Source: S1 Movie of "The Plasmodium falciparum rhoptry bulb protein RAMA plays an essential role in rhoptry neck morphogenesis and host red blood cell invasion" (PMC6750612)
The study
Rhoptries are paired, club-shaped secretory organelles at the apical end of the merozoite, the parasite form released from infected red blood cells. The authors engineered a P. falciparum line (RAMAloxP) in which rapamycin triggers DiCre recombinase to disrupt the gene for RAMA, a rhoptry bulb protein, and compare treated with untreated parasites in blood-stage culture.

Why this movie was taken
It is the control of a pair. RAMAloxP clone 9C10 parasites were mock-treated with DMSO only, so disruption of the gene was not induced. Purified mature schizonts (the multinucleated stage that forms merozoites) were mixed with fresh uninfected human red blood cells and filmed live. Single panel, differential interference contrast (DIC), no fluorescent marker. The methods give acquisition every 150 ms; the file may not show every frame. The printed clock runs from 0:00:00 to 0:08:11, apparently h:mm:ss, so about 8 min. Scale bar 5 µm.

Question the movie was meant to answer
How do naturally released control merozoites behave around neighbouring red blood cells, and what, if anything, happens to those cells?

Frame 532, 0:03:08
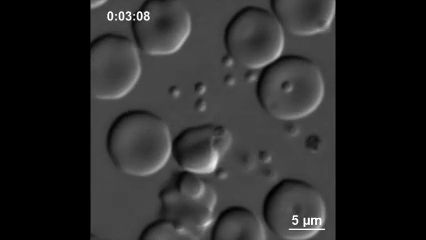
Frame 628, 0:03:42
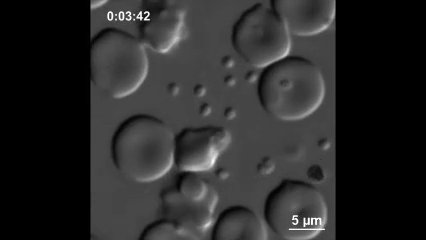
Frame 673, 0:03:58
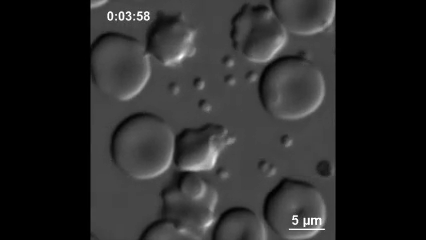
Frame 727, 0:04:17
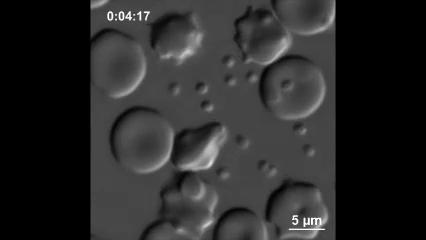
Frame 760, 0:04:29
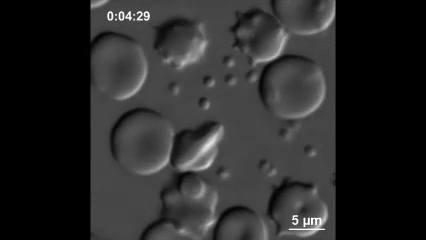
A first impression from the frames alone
The cup-shaped cell may be a hidden fifth responder, shifting from cup to disc instead of from disc to spiky cell. Seen: the cell is cupped from the start, folds around a merozoite-sized body from about 0:02:51, and reopens around 0:04:56-0:05:02 as a nearly flat, slightly angular disc. It does not become a deep cup again by 0:08:11. The interval from folding to reopening is about two minutes ten seconds, close to the two and a quarter to three minutes between deformation and spiking in the four other cells. Established: red cells lie on a stomatocyte-discocyte-echinocyte series, and an echinocytic stimulus moves a cell one way along it. Inference: the same stimulus that makes a disc spiky could only bring a cup back to a disc, so scoring invasion by spikes would miss cells that start cupped. The main alternative is a tilted or trapped cell popping free from its neighbours.

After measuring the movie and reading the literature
Cup-shaped red cell crumples, then springs flat
In this malaria film one cup-shaped red blood cell (1 of 1) visited by parasites crumples for about two minutes and then opens within about ten seconds into a flat disc that stays flat, but the film cannot show whether a parasite entered it or whether this is a hidden form of the usual spiky response.

The tests that would decide this, a calcium dye, a parasite marker, 3D shape and more cups, do not exist for this film, and the one search for a parasite in the final disc found none. What follows concerns one cell.

The event is real. A red cell beside the bursting schizont starts as a cup, is strongly deformed by merozoites from about 0:24, and is still a cup at 2:49. A merozoite sits on its mouth at 2:48 and fades by 2:56. The lip folds and the outline becomes polygonal by 3:11-3:22. It stays crumpled until about 4:50, then opens and remains a disc to 8:11.

It was not a smooth slide from cup to disc. In a large window, surface relief rises from about 18 to 60, then falls from 45 to below 7 in about ten seconds. A smaller central window instead falls early in the crumple, so the centre may flatten while folds form around it; this partly favours the first reader. During opening a blurred flap swings into focus and a seam shows at the left neighbour, which looks like mechanical unfolding (inference).

The timing argument depends on the starting point. From the merozoite at 2:51, opening comes two minutes later. From the first strong deformation at 0:26, the interval resembling the 2.5-3 minute lag of the other 4 of 4 spiking cells ends in crumpling, not opening. Both starts are by eye. Against my reading, folding begins within seconds of the merozoite vanishing, sooner than published entry plus delay.

Invasion is not shown. Small knobs on the disc are not proof of spikes: one is at least partly an outside merozoite that reappears at frame 1015.

In the mutant film 0 of 6 measured cups flattened in eight minutes. This is weak: only one was strongly deformed, and it folded briefly and recovered without invasion, so contact alone can fold a cup.

The paper does not describe this cell or score starting shape, and it counts invasion and echinocytosis separately. Calcium entry is known to raise echinocytes at the expense of stomatocytes and discocytes, and merozoites cause calcium flux and echinocytosis even without entry. What would be new is one cup, in one film, ending as a disc after merozoite contact. Its cause is untested, and mechanical folding and release remains nearly as likely.

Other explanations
1. Purely mechanical folding, tilt and release (about 32%). For: touches left neighbour and lower cell; seam and flap; merozoite at the right tip about 3:30-4:10; contact alone folded 1 S2 cup briefly. Against: two minutes of sustained crumple; 0 of 6 S2 cups flattened, though only 1 was strongly deformed.
2. The finding's reading, a shift from cup to disc along the shape series about 2 min after invasion (about 18%). For: right direction, no return to a cup, central ROI relief already lower at about 3:11-4:14, 4 neighbours spike. Against: large-ROI relief triples first; end step takes about 10 s with a flap moving through focus; only the 2:51 anchor gives the matching delay, 0:26 to opening is about 4 min 26 s; early corners.
3. Ordinary echinocytosis with early recovery (about 7%). For: top-right cell recovers to a smooth disc by about 7:01-7:18. Against: crumple lasts about 2 min, versus 313-576 s in print.
4. Focus or display artefact (under 3%): neighbours stay in focus.

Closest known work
Nearest: PMC10813235 (passages read): Yoda1 raises calcium and increases echinocytes at the expense of stomatocytes and discocytes. Same: cups can be driven along the series. Differs: drug, populations, no parasite, no single-cell tracking.
PMC8206130 (passages read): merozoite calcium flux at final deformation, reduced volume rises just after invasion, echinocytosis even when entry is blocked. Differs: no cup-to-disc outcome in the passages read.
PMC3515438 (passages read): timing of P. falciparum entry (about 30 s), echinocytosis 30-70 s later, lasting 313-576 s, then normal shape. Differs: spikes, no starting cups.
PMC4687929 (opened): invasion stages only. PMC13090196 (opened): no match for the terms. PMC10113305 and PMC6474605: abstracts only.
Left as new: one cell in one film, cause untested.

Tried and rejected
Automated outlines for area and corners failed where neighbours or merozoites touched. Contrast-stretched averages found no convincing parasite in the disc, though a spot shows in the recovered top-right cell. Knobs as spicules: rejected, one is at least partly an overlapping merozoite. Drift, repeats and focus as the cause: rejected. Relief rise as ROI-independent: rejected (a check versus 35). Searches on stomatocytes with invasion or chlorpromazine gave no match. All 40 calls are used, so no further test could be run.

